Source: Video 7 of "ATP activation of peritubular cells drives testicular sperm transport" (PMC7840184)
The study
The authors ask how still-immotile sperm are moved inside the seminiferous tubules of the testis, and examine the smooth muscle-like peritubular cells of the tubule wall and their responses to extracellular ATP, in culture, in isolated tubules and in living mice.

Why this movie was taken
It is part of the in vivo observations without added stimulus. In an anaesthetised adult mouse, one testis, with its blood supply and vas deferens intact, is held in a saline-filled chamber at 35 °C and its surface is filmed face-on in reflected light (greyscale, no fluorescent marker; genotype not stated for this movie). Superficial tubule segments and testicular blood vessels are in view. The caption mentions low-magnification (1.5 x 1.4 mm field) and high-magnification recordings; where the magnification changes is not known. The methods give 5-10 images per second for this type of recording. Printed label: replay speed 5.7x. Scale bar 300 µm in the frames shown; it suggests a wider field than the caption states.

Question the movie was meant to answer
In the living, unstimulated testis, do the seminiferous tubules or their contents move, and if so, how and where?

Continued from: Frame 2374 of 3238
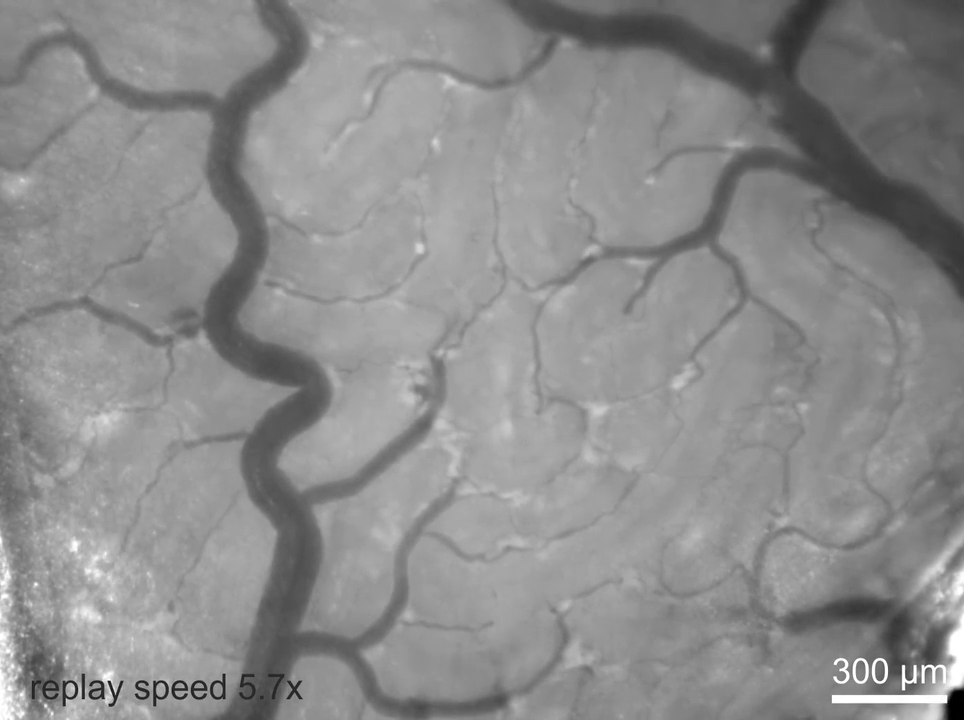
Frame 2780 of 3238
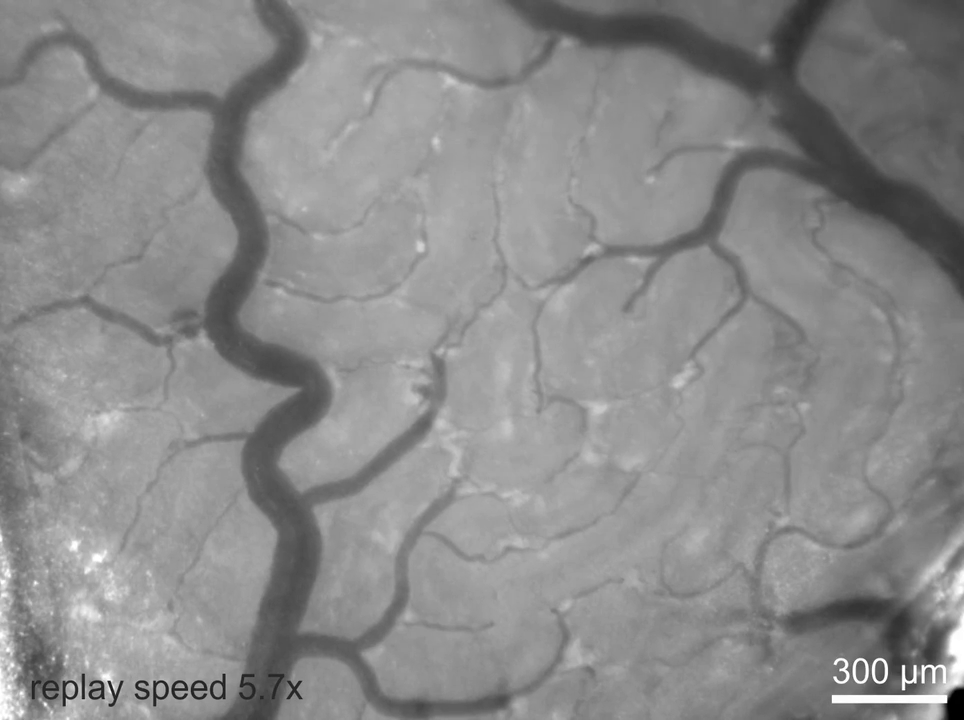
The same tubules contract again, so the activity recurs. The sinuous marginal loop and the upright loops above the forked vessel darken at about frames 2377 to 2407 and again at 2689 to 2713, about 300 frames apart, as they also were from their first bout. At the printed replay speed this is about a minute if the file plays at 30 frames per second. The hook (about 2515) and then the hairpin (from about 2530) contract some 400 frames after their previous bout, so sites keep different intervals.

Loops beside the trunk's bend, the nested loops and the round loop also take their turns. The hairpin's kinked vessel again swings about 10 µm toward the open end and is nearly back by 2581; the small vessel among the nested loops again moves about 13 µm. Repetition of the same displacement in the same place is strong evidence for a contractile wall and against settling tissue.

Small bright specks here drift straight across vessels and loops alike, so they float above the capsule and are not luminal sperm. From about 2755 the whole field falls quiet, as if the sheaths had relaxed together.

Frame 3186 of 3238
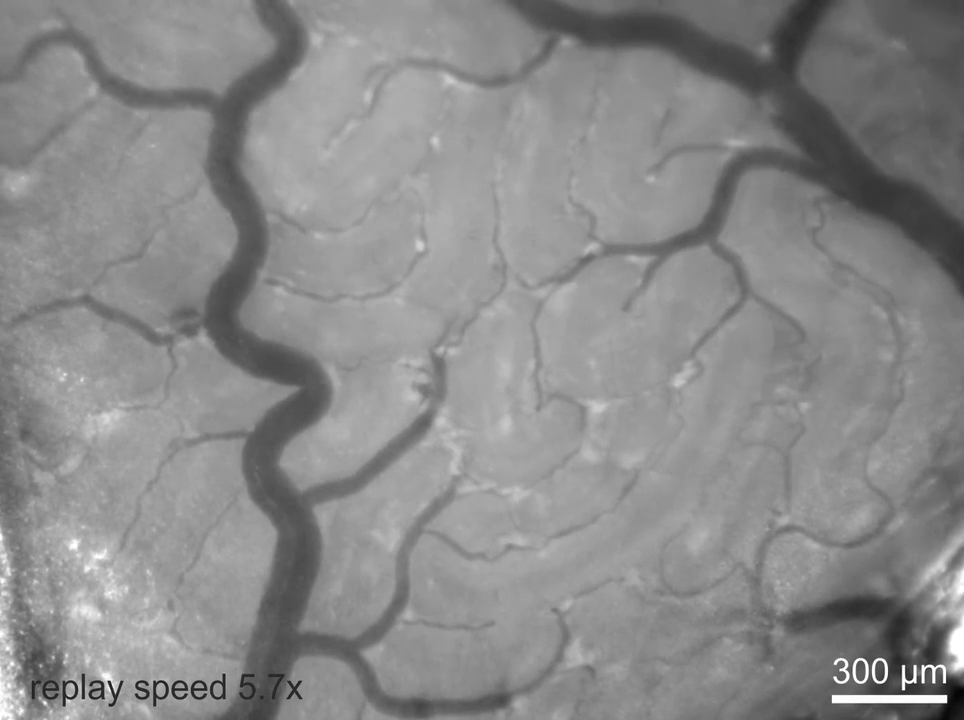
The tubules stay quiet for most of this interval and then contract in a new bout. Until about frame 3019 hardly any loop moves, apart from a small shift by the trunk's lower branches near 2880. The sinuous marginal loop then contracts (about 3030), followed by the upright loops and the round loop below the forked vessel (3037 to 3055), the nested loops beside the trunk (3073 to 3103), the hook (from about 3085) and the hairpin (from about 3100).

The hairpin's kinked vessel moves about 12 µm toward the open end of the limbs by about 3120 and is nearly back at 3151. A darkening band then runs along the hairpin again, rounding the bend in the direction seen in the close view, and the hook contracts once more at about 3165. One tubule can thus fire twice in quick succession.

The long pause followed by activity in loop after loop suggests that excitability of the peritubular sheaths rises and falls over a wide area, with local control of exact timing. A shared chemical or nerve influence is possible but not tested here. The trunks hold their calibre. No luminal clump can be followed, so the waves are shown but net sperm transport is not.

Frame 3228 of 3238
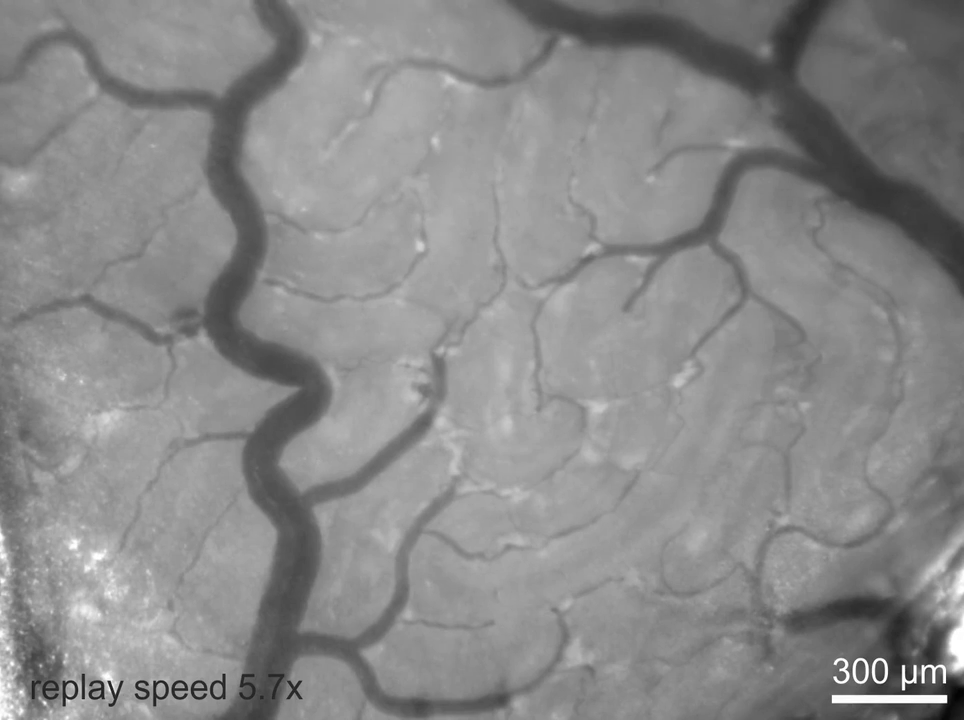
The tubules in the centre have fallen quiet, while loops across the winding trunk are still contracting. At about frames 3187 to 3223 darkening bands curve along the loops on that far side, first near the trunk's upper side branch and then deeper along the next bend. The trunk beside them shifts by only about 2 µm. The hairpin, the hook and the upright loops meanwhile show no new band, and the hairpin's vessel lies close to its starting place.

Activity therefore ends in one district while continuing in another, which fits sheaths that contract intermittently and recover between episodes. An anaesthetised mouse probably breathes and its heart beats many times in this span, yet the central vessels hardly move, so the organ is well steadied and these motions are local.

Across the movie, the unstimulated testis shows spontaneous contraction waves that run along single tubules, round their bends, and recur. What they carry is not resolved: no sperm or clump could be followed along a lumen.

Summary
Peritubular cells wrap each seminiferous tubule in a thin contractile sheath that could squeeze Sertoli-cell fluid and immotile sperm along the lumen. In this unstimulated testis they appear to do so in waves. Frames 1–841 are anatomy on held images. The enlarged recording is then played fast (841–1030) and again in real time (1135–1860), so its two waves are each shown twice. First a darkening band runs round the hairpin tubule (889–913, again 1200–1300), covering about 1.2 mm in about 95 real-time frames. Behind it the bend is drawn in by about 11 µm and the shared cleft shifts by about 7 µm, while the main trunk moves less than 1 µm. Then a band rounds the neighbouring hook (967–985, again 1657–1705). In the wide 5.7x replay (1963–3235) many loops contract in turn, recover, pause together (2755–3019) and contract again, up to the final frames.

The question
Yes: the tubules move without added stimulus. Contraction waves travel along single tubules, round their bends, in the direction of the authors' arrows for the two traced tubules. They arise at many sites, at different times, and recur. Their confinement to one tubule, their order along its axis, and the repeated, reversible 9–12 µm swing of the same hairpin vessel exclude breathing, pulse, focus change and settling as main causes. The peritubular sheath is the likeliest motor, although no marker reports its cells here. The tubules do not visibly narrow face-on, so the dark band may be displaced fluid or reshaped wall rather than the squeeze itself. Sperm or clumps could not be followed, so net transport and its direction toward the rete testis remain unshown.

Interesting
1. The waves are ordered and fast, roughly 0.3–0.4 mm per second if the file plays at 30 frames per second, whereas isolated tubules have been reported to contract finely and irregularly without clear peristalsis [PMC3765674]. An intact blood supply, temperature or tubule continuity may matter. Confidence in the wave is high, in the speed moderate. Filming the same tubules before and after isolation would test it.

2. The upright loops and the sinuous loop fire close together, about every 300–350 frames (about a minute under the same assumption), and the hook and hairpin at longer intervals; most of the field then pauses together. This suggests local pacemaking under a shared influence, or adjacent loops of one coiled tubule. Confidence in the recurrence is high, in the cause low. Wide-field calcium imaging of peritubular cells with tubule tracing and staging would separate these.

3. The hairpin limb's borders part by a few micrometres as the dark band passes, and its bend is drawn in afterwards. A fluid bolus could run ahead of the squeeze, which would help carry sperm. Confidence is low to moderate. Cross-sectional imaging of the lumen with a luminal tracer during a wave would show whether content moves forward, back, or only mixes.

